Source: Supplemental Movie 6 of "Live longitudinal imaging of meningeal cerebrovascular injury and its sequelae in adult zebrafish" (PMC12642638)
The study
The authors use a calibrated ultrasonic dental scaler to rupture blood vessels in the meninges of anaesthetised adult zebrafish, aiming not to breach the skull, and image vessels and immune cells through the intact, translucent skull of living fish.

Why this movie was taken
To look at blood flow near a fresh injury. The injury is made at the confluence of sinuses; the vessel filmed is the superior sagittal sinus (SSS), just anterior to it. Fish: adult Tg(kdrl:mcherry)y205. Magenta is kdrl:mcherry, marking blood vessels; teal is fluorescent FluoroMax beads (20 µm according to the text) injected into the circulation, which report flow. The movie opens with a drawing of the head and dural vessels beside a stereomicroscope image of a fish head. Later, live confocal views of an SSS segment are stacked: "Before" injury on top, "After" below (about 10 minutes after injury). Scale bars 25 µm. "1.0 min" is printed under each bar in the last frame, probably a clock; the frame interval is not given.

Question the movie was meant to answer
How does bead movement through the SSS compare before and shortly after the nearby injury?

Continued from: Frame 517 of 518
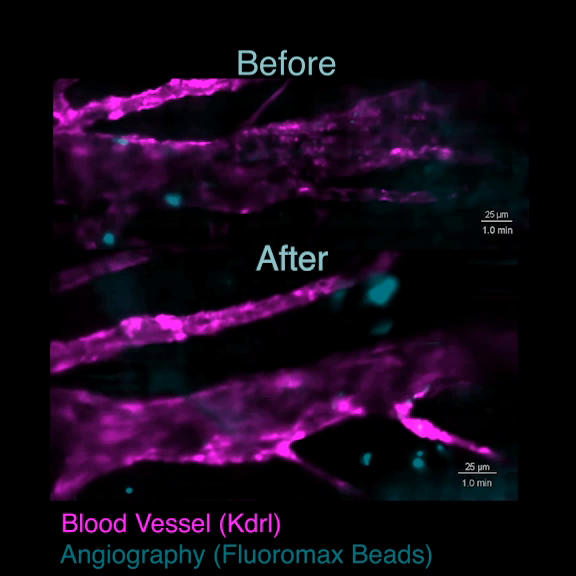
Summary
The superior sagittal sinus (SSS) is a thin-walled dural vein on the brain surface that joins the confluence. The opening still shows probable meningeal blood around that confluence. About ten minutes after the rupture, the kdrl:mcherry-marked SSS remains an open trunk with no visible tear (frame 151). Plasma carries beads through it before and after injury, from 0.0 to 1.0 min on the clocks, always toward the trunk's broader end where a bead can be followed. The clocks put successive images about 0.15–0.17 s apart. Before injury, single beads covered about 210–285 µm in two or three such steps (frames 173–176, 220–223, 284–287, 452–454, 467–470), roughly 450–650 µm/s. After injury, one bright bead or clump covers about 250 µm in three steps (frames 363–386), and pairs in neighbouring images step about 85–150 µm (for example frames 272–273, 409–410). Beads near walls or in a dim side vessel move several to ten times more slowly, as laminar drag would predict. Some beads pause at a wall for up to about two seconds in either state, then leave. Frames 297–403 hold a few images each, so lulls there cannot be timed.

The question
The movie answers this well for persistence and direction. Flow through the SSS is retained: in the evenly spaced images, beads clear the trunk repeatedly, and the longest spell without a clear bead is about 1.6 s before injury and about 1 s after. Displacements between neighbouring images peak in the same direction in both states, with no comparable backward peak, so reversal is very unlikely. Typical fast steps are about 80–115 µm before and 80–130 µm after, or roughly 500–700 and 500–850 µm/s, so there is no sign of marked slowing. A modest change, including a slight speeding, cannot be judged: the fields may not match, focal depth is unknown, beads are sparse and after-injury matches are less certain. Anterior and posterior are not marked. In another recording from this study, neutrophils in the sinus run toward the end that appears to be anterior, both before and one day after injury, so backward drainage as in mammals should not be assumed. Continued flow cannot distinguish an open confluence from leakage through its tear.

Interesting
1. Bead-channel bodies lie outside vessels after injury and stay fixed (frames 151–517), without clear counterparts before. They could be escaped beads, bead-laden phagocytes or autofluorescent tissue; another recording from this study shows labelled red cells pooled outside the injured sinus, so leakage is plausible. Confidence is high that they are fixed, low on identity or cause, since the segments may differ. Spectral imaging, a macrophage reporter and the same site imaged without beads would test this.

2. A dim vessel beside the uninjured SSS carries slow, round beads (frames 241–244, 408–410, 515–517), at about 60 µm/s or less against about 500 µm/s in the trunk. It could be a smaller, slower tributary or parallel drain; weak kdrl signal could reflect depth or vessel type. Confidence is high on slow flow, low on identity. Depth stacks and venous and lymphatic reporters would help.

3. Beads arrest briefly and come free. Before injury, one stays by the wall for about two seconds and then creeps on (frames 225–241), and a larger one stops for half a second (frames 278–281). After injury, a small one holds for about 1.3 s (frames 447–455). Weak adhesion in low shear, brief obstruction or contact between beads and blood cells could do this. Confidence is high that pauses occur, low on cause, and their presence before injury argues against an injury-specific response. Platelet and fibrin reporters, with inert-bead controls, would separate these.

